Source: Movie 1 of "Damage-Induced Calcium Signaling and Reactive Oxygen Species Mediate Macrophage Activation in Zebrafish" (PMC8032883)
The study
The authors cut the caudal fin fold of living, anaesthetised zebrafish larvae at 3 days post-fertilization, just at the posterior end of the notochord, image the tail, and test which early wound signals affect macrophage behaviour.

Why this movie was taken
It is part of the basic description of the reporter line after injury; no drug treatment is mentioned. The larva is Tg(mfap4:mCherry-F/tnfa:GFP-F). Red is farnesylated mCherry, expressed in macrophages; green is farnesylated GFP, reporting cells that express tnfa, a pro-inflammatory cytokine gene used here as a marker of M1-like activation. Overlap of red and green looks yellow. Single panel; the white line on the right marks the wound margin. Each frame is a maximum projection of a confocal z-stack (78 µm deep, 3 µm steps), one every 3 min. The printed clock is in hours post-amputation (hpA), from 2.00 to 9.45, apparently decimal hours. Scale bar 100 µm.

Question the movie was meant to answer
After the fin fold is cut, where are macrophages over time, how do they move, and do any cells express tnfa, and if so which, when and where?

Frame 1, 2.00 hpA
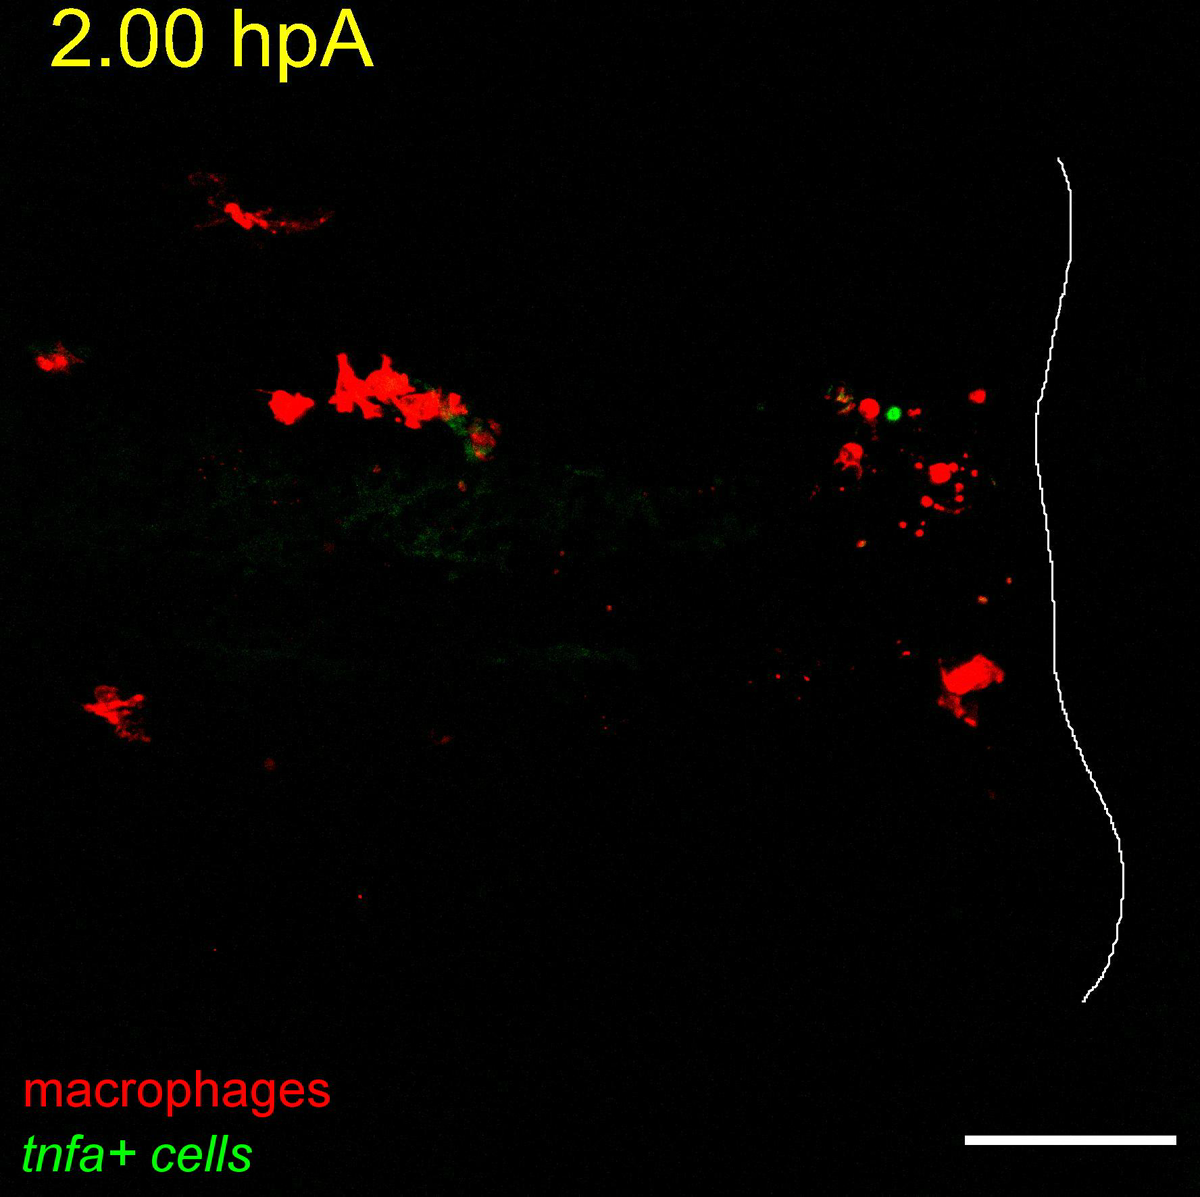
The system is the innate immune response to a cut in the zebrafish tail fin fold, a thin double epithelial sheet with sparse mesenchyme. Macrophages patrol this tissue and the blood-forming tissue of the tail. In other work, a calcium flash at the wound drives hydrogen peroxide release that attracts inflammatory cells [PMC3629559]. With this tnfa reporter, intact fins show no GFP-F, macrophages reach the cut from about 1 hpA, and some express GFP-F from about 3 hpA [PMC4521581]. Here mfap4-driven mCherry-F outlines macrophages, and GFP-F reports tnfa transcription with a delay for protein to accumulate, so the movie can show whether activation follows arrival.

At 2 hpA some macrophages are already near the wound, but macrophage tnfa activation is not clear. One large macrophage lies close to the margin; several rounded mCherry bodies, the largest nearly cell-sized, lie within about 100 µm of it among smaller ones. They could be rounded macrophages, dying cells or fragments. Farther forward, branched macrophages, some clustered about 300 µm from the cut, form a possible reserve; one still frame cannot show their direction. The strongest GFP is a small round body near the wound lacking mCherry, perhaps a non-macrophage cell or debris. Weak mixed signal at the cluster's posterior end and beside the rounded bodies could be early tnfa expression or autofluorescence, as could the faint axial haze.

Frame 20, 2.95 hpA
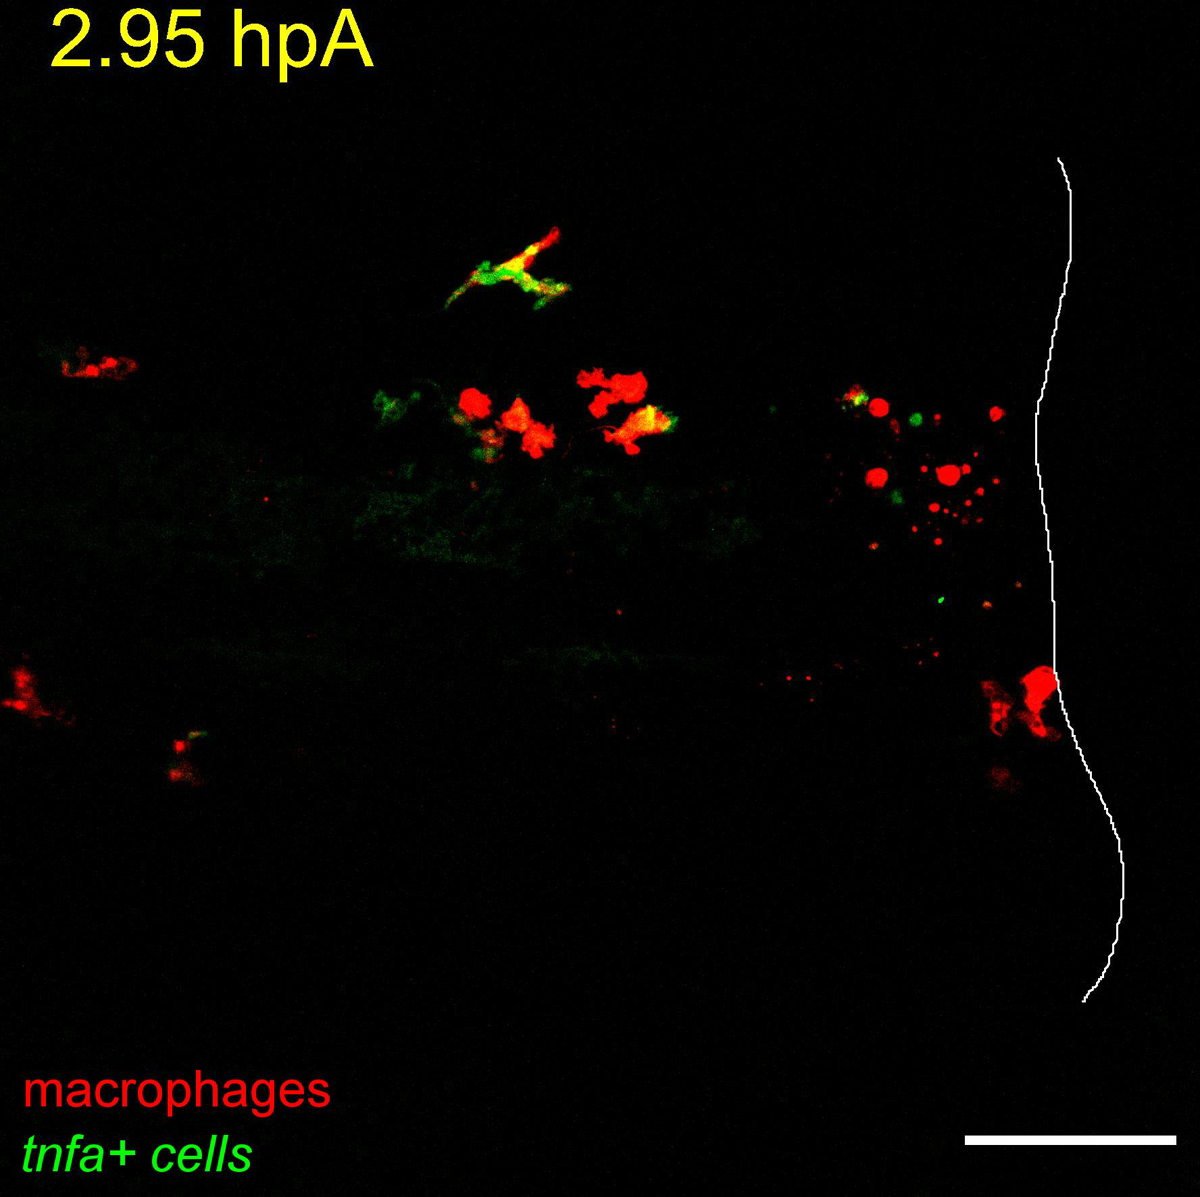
Cells are advancing toward the cut, and tnfa is already expressed in some that are still en route. A weakly GFP-F-positive cell without detectable mCherry leaves the cluster at about 2.2 hpA, crawls some 140 µm in 30 min (roughly 5 µm/min, briefly above 10) and reaches the rounded bodies by 2.7, where only a faint spot remains visible. It is the first recruit seen to arrive on this side. Its missing mCherry and bursts of speed would suit a neutrophil or a macrophage with little mfap4 reporter.

The branched macrophage in the fin fold, apparently the same cell throughout, gains GFP-F from about 2.35 hpA, then crawls posteriorly and is strongly double-positive by 2.8, still some 260 µm from the margin. Because GFP takes time to mature, its promoter was probably active earlier, so activation need not wait for arrival; a diffusible signal, or one met along the way, could trigger it.

The clustered cells repeatedly separate and regroup, their front advancing about 100 µm, and one leader now carries GFP-F. Other weak signal behind them stays put, as does the axial haze, so for those, stationary tissue or autofluorescence is likelier. Macrophages touching the ventral margin remain without clear GFP-F. Most rounded bodies near the wound barely move, so they are more likely dying cells or debris than recruits.

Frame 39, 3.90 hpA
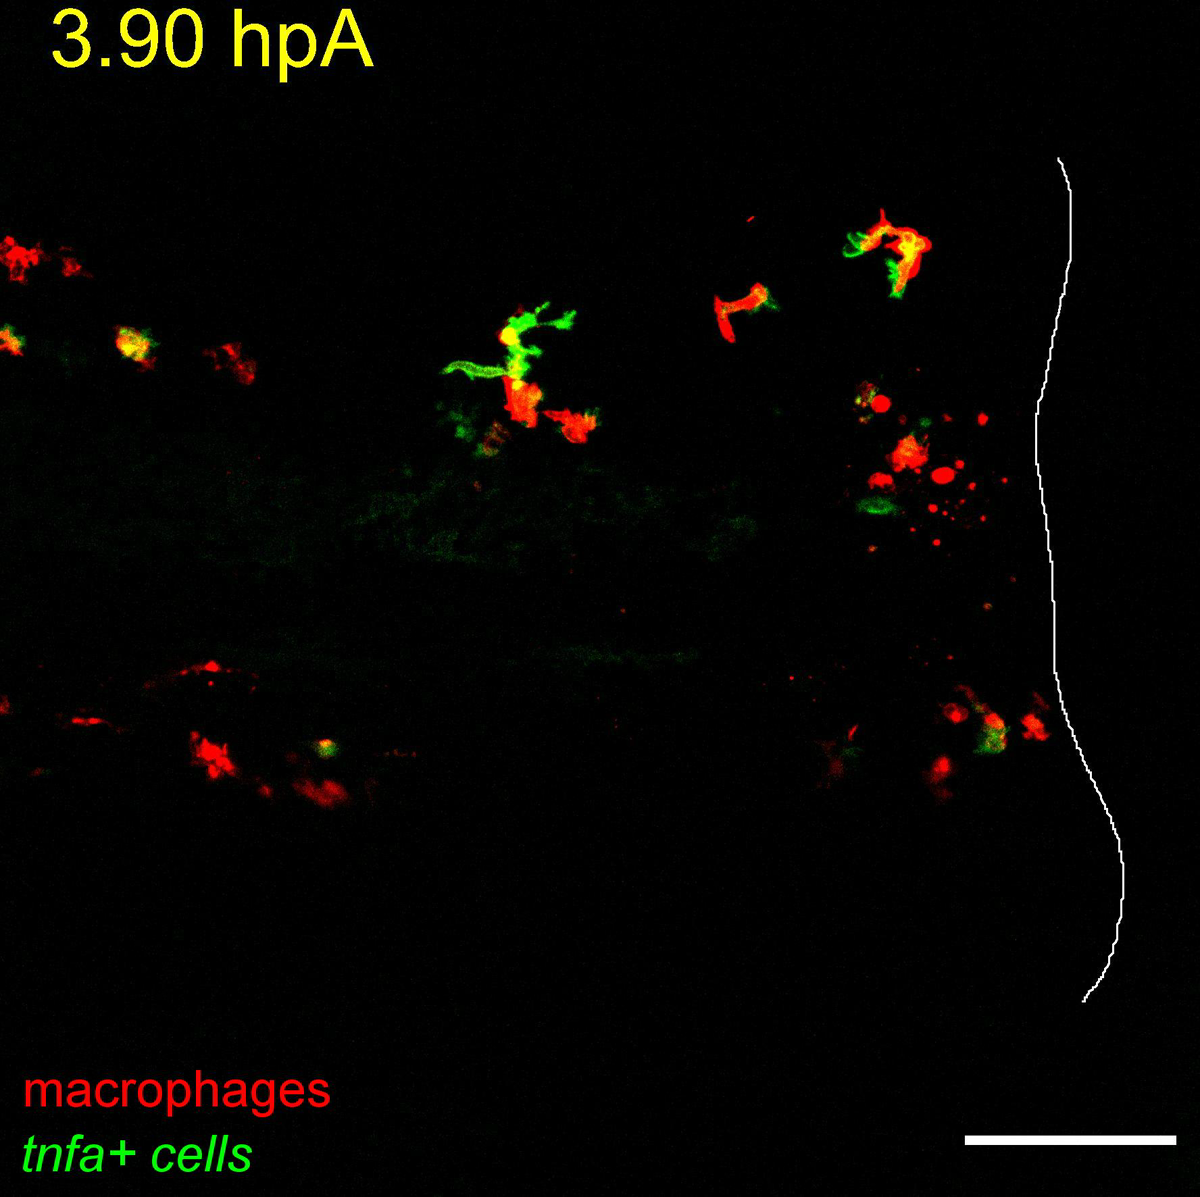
Macrophage recruitment now splits into fast travel and local lingering, and tnfa expression does not track either. The GFP-F-positive leader leaves the cluster and covers roughly 120 µm by 3.4 hpA, about 4 µm/min, then turns into the dorsal fin fold and lingers about 70 µm from the cut, still double-positive. A second macrophage follows and enters the field of rounded bodies, with only weak GFP-F. It may be clearing debris, but most bodies persist and engulfment is not resolved.

The branched cell, in contrast, keeps reshaping about 250 µm from the margin, its GFP-F increasingly outweighing mCherry, and ends touching a cluster macrophage. Its earlier posterior crawl was therefore not sustained, and strong activation does not guarantee recruitment.

More macrophages enter from the anterior, some already GFP-F-positive over 400 µm away, so the trigger may reach far or predate the cut. Near the ventral margin, the cells spread out and GFP-F becomes clear in or against one by 3.9 hpA, possibly local activation.

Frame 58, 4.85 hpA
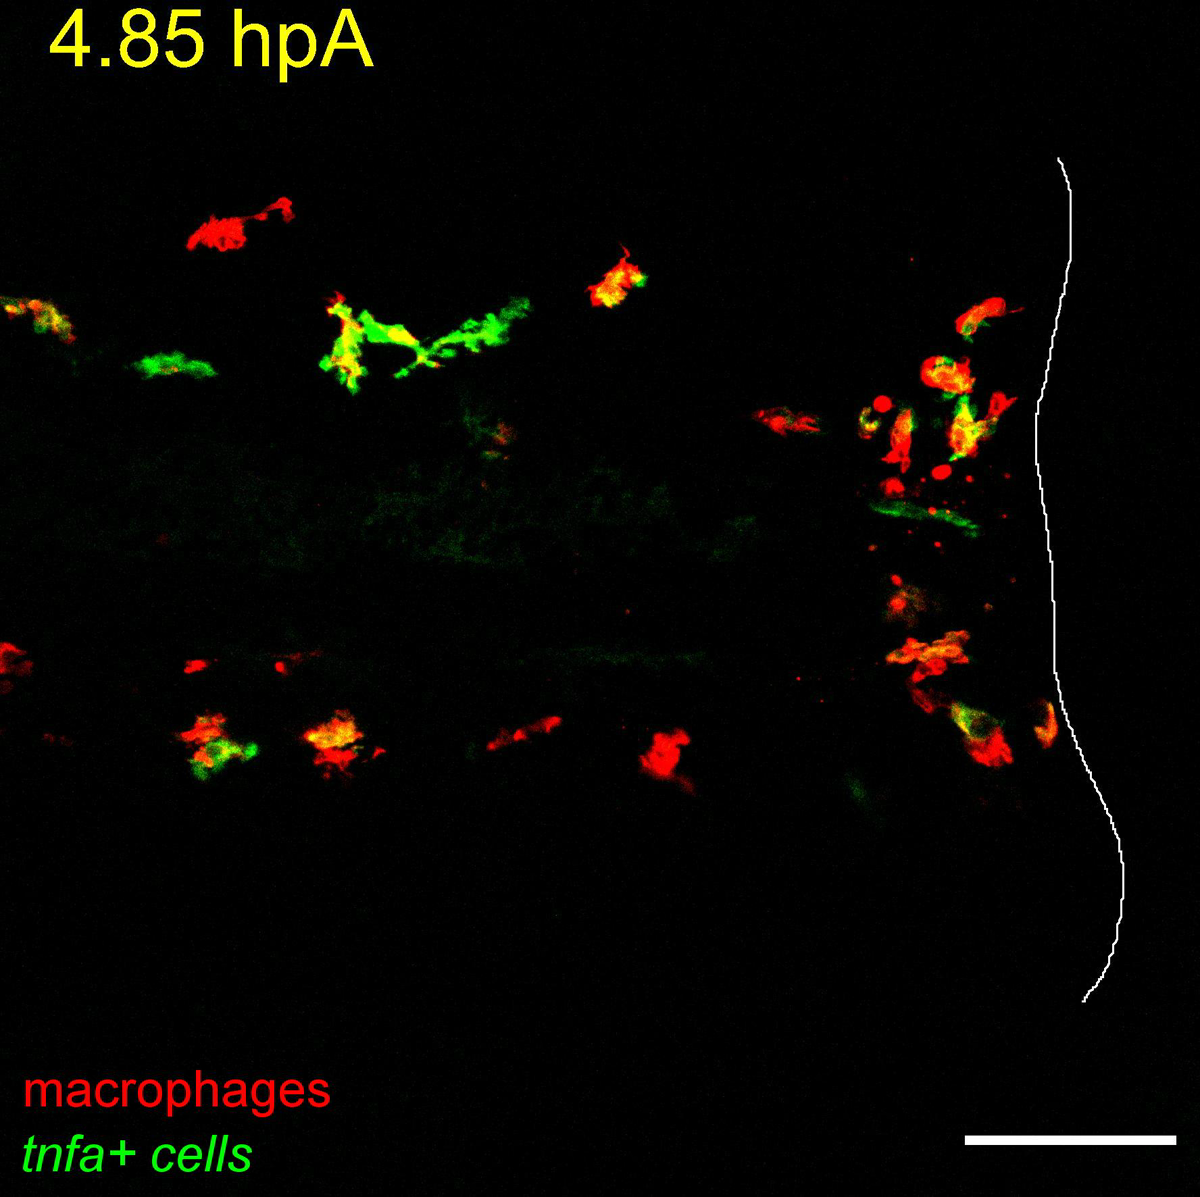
Recruitment becomes retention: macrophages now collect along the cut, and tnfa expression there is shared by several cells. The GFP-F-positive leader apparently resumes migration, reaches within about 20 µm of the margin by 4.2 hpA, then stays among the rounded bodies. Others join it, one possibly covering 80 µm in 9 min, so about eight or more cell-sized macrophages now lie within roughly 90 µm, many double-positive, and the mCherry-F area near the cut nearly doubles. Some look hollow and several small bodies are gone, consistent with phagocytosis, though uptake is not resolved.

A thin GFP-F cell close to the body axis, without detectable mCherry, lengthens in place from about 20 to 50 µm. It could be a tnfa-expressing stromal or epithelial cell, but it lies where the mCherry-negative crawler faded from view, so a settled leukocyte is also possible.

Farther forward, the branched cell still does not advance; a double-positive macrophage from the anterior comes to meet it. Macrophages without clear GFP-F move posteriorly along both dorsal and ventral fin fold, while two ventral ones far from the wound carry it. Activation is therefore patchy at every distance, not a simple gradient from the cut.

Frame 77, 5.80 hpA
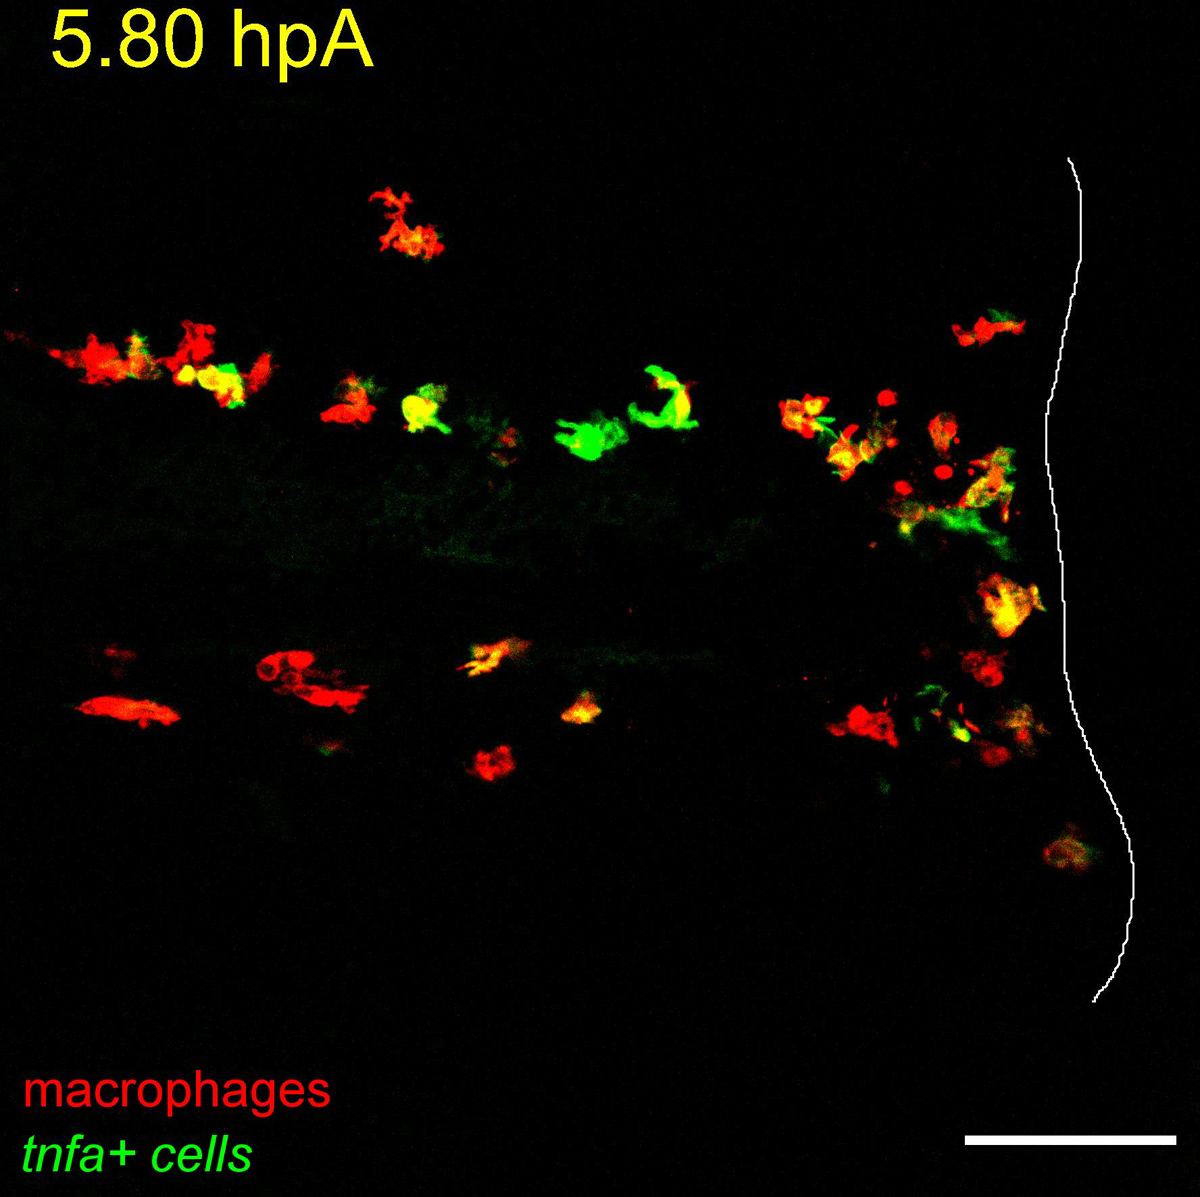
Recruitment is still running nearly 6 hours after the cut, and strongly tnfa-expressing macrophages now join it. The dorsal pair separates. Its double-positive member crawls posteriorly, covering roughly 150 µm in the interval, briefly touches a macrophage ahead and ends about 180 µm from the margin. Its GFP-F-rich partner advances less, then rounds up; another GFP-F-rich cell reaches it and they end as one mass, which could be overlap, contact or engulfment. The earlier reading that these activated cells were not being recruited needs softening: they were delayed. Their scant mCherry may mean weak mfap4 expression or another crawling leukocyte type.

More macrophages enter dorsally and ventrally, including elongated ventral ones without clear GFP-F, so activation remains mixed.

At the wound, macrophages mostly stay, one shifting about 60 µm along the edge. Near the ventral margin, GFP-F-rich cells alternate between spindles and scattered pieces: patchy at 5.6 hpA, whole again at 5.65, in pieces at 5.8. Such quick reversals suit cells thinning or slipping partly out of the imaged depth better than death.

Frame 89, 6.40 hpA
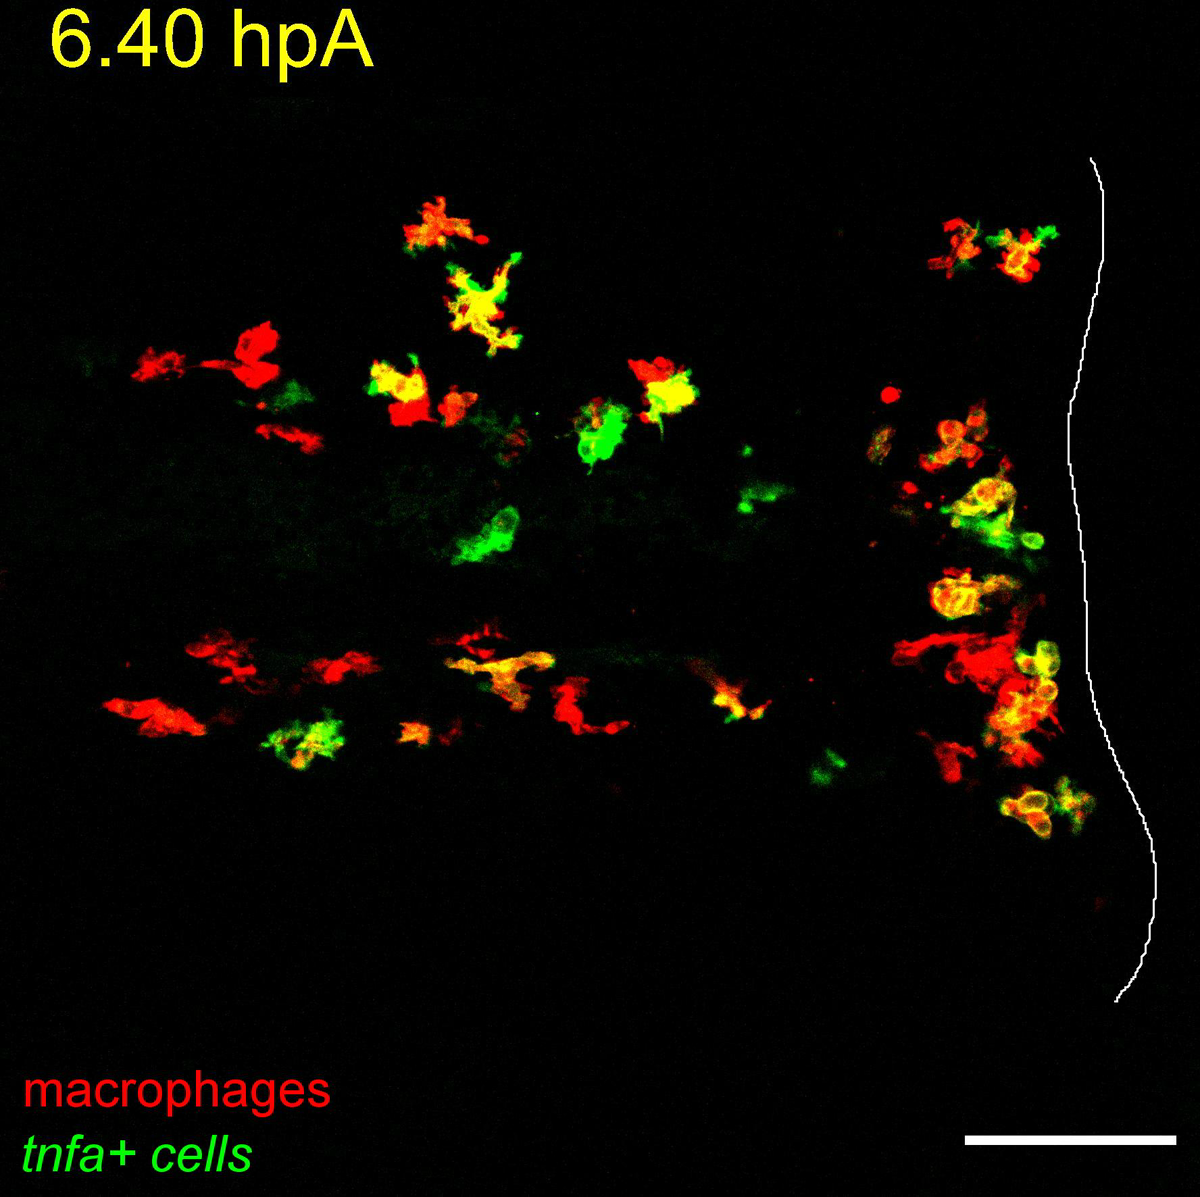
Macrophages pack more densely along the wound while tnfa-expressing cells farther forward still take varied paths. At the ventral margin, macrophages without clear GFP-F and rounded double-positive ones gather into an almost continuous band. Several show ring-like outlines; these may enclose phagocytic vacuoles, but a membrane-targeted reporter also draws a ring around any rounded cell. The nearby GFP-F pieces do not signal a clearance: a GFP-F-rich spindle is whole again there by 6.05 hpA, a GFP-F-rich cell then backs some 50 µm away from the cut, and patchy double-positive signal at the edge resolves into an intact rounded cell by 6.2. Dorsally, a double-positive macrophage moves out along the edge and settles about 40 µm from it, so arrivals also spread.

Another strongly double-positive cell crawls about 120 µm in 36 min, then veers into the dorsal fin fold instead of heading straight for the cut. The GFP-F-rich mass is joined by a macrophage, then releases a GFP-F-rich cell that crawls over the body axis, so contact or overlap now looks likelier than engulfment. That motility also favours a leukocyte, perhaps a macrophage with little mfap4 expression. Ventrally, a far-forward cell becomes clearly double-positive, keeping activation patchy.

